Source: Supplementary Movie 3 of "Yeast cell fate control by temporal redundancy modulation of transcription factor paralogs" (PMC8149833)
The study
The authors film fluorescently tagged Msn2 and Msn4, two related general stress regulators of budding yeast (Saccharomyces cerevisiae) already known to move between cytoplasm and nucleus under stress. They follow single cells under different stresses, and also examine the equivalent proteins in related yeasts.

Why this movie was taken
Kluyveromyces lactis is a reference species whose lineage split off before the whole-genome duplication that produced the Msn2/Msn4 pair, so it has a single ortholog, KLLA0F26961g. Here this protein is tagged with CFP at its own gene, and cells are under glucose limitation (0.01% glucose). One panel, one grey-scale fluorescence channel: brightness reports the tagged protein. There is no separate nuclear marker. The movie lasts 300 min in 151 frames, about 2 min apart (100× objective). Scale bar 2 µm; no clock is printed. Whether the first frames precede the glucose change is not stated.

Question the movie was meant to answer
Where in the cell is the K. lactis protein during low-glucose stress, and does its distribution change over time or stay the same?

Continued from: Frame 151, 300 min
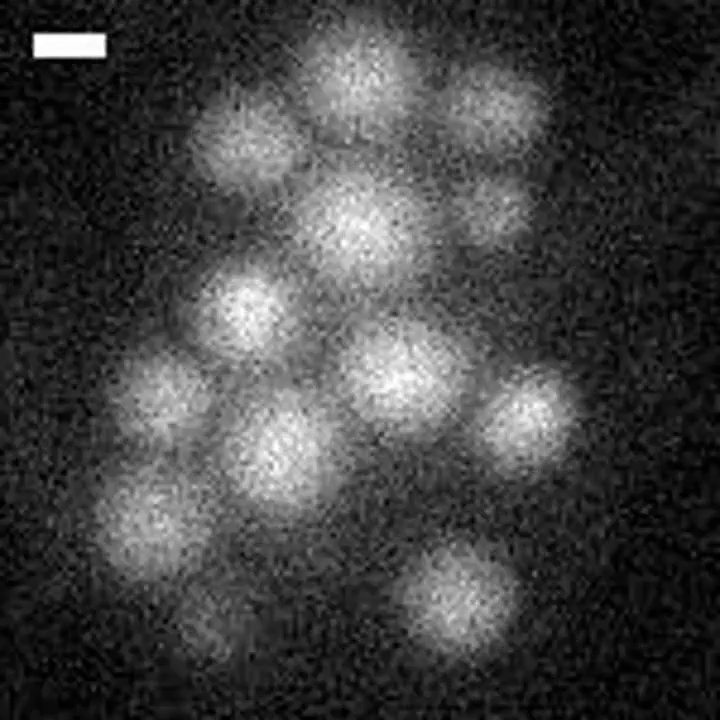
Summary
In *S. cerevisiae*, active PKA keeps Msn2 phosphorylated and largely cytoplasmic; glucose loss lowers PKA activity, allowing nuclear import and stress-gene activation. Here, the *K. lactis* ortholog filled most of each cell body for most of 300 min, but several cells repeatedly gathered it into a compact region and released it again. The large cell below the top pair held an off-centre pool from 0 min, dispersed it at 46–52 min, regained it by about 72 min, and kept it with changing tightness until it loosened from about 276 min. Its smaller neighbour gathered protein at about 48–76 and 110–122 min, the small cell of the top pair at about 72–84, 116–138 and 232–270 min, and the lone cell at 0–6, 36–54, 180–194 and 256–268 min. If these regions are nuclei, import and export shift on each cell's own schedule.

Growth continued slowly. The ten starting bodies became thirteen, with new buds visible from about 76, 230–236 and 244–248 min; each carried the regulator without a visible nuclear pool. The regulator's signal also rose over five hours, by about a fifth in the brightest cell and nearly twofold in the dimmest, so it was probably accumulating.

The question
The movie answers this partly. The protein is mostly cytoplasmic or evenly shared, with transient, partial concentration in individual cells. Its distribution does change over time, in pulses that are mostly out of step. Clear examples are the loss at 46–52 min and return by 72 min in the large cell, the pulse at 110–122 min in its neighbour, and the gathering at 232–240 min in the small cell of the top pair. There was no synchronous entry or exit.

The pulses are weak: the brightest part of a cell moves from roughly 15–25% to 25–35% above that cell's average, against up to about 85% for Msn2 in the *S. cerevisiae* movie of the same paper. The fission yeast protein in the companion movie, described as showing no dynamics, gives smaller swings by the same measure, though its cells differ in shape and stress. The largest K. lactis pulses exceed that, while the small ones cannot be told from noise. Without a nuclear marker I cannot prove that the compact regions are nuclei, and without a known stress start I cannot say whether an earlier shared entry was missed.

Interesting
1. Neighbouring cells pulsed out of step under the same glucose, and one held its pool for about 200 min. In *S. cerevisiae*, intermediate PKA activity makes Msn2 move in and out of the nucleus [PMC5376668], so these cells may sit near such a threshold with different set points. I am confident of the redistribution, and moderately that it is nuclear; vacuole displacement or nuclear movement could mimic part of it. The imaging light could also contribute, since blue light alone makes Msn2 oscillate in *S. cerevisiae* [PMC5376668]. A histone marker, z-stacks, lower light doses and graded PKA inhibition would test this.

2. The top cell's bud, which emerged around 76 min, probably became a mother itself, because a new bud grew beside it from about 244–248 min. Daughters may therefore complete a cycle despite scarcity. The growth is clear, but the parentage is moderately sure. Membrane and septum markers would establish it; comparing glucose levels and blocking respiration would test what supports growth.

3. The dim cells roughly doubled their signal while the brightest gained little, so cells became more alike, and the top cell's bud rose from about half of its mother's brightness at 110 min to over four-fifths at the end. Low glucose may raise the regulator's synthesis or stability. Thicker cells, focus, haze from neighbours or rising autofluorescence could explain part of it, so my confidence is moderate. An untagged strain, a constitutive reference fluorophore and volume-corrected z-stacks would decide.

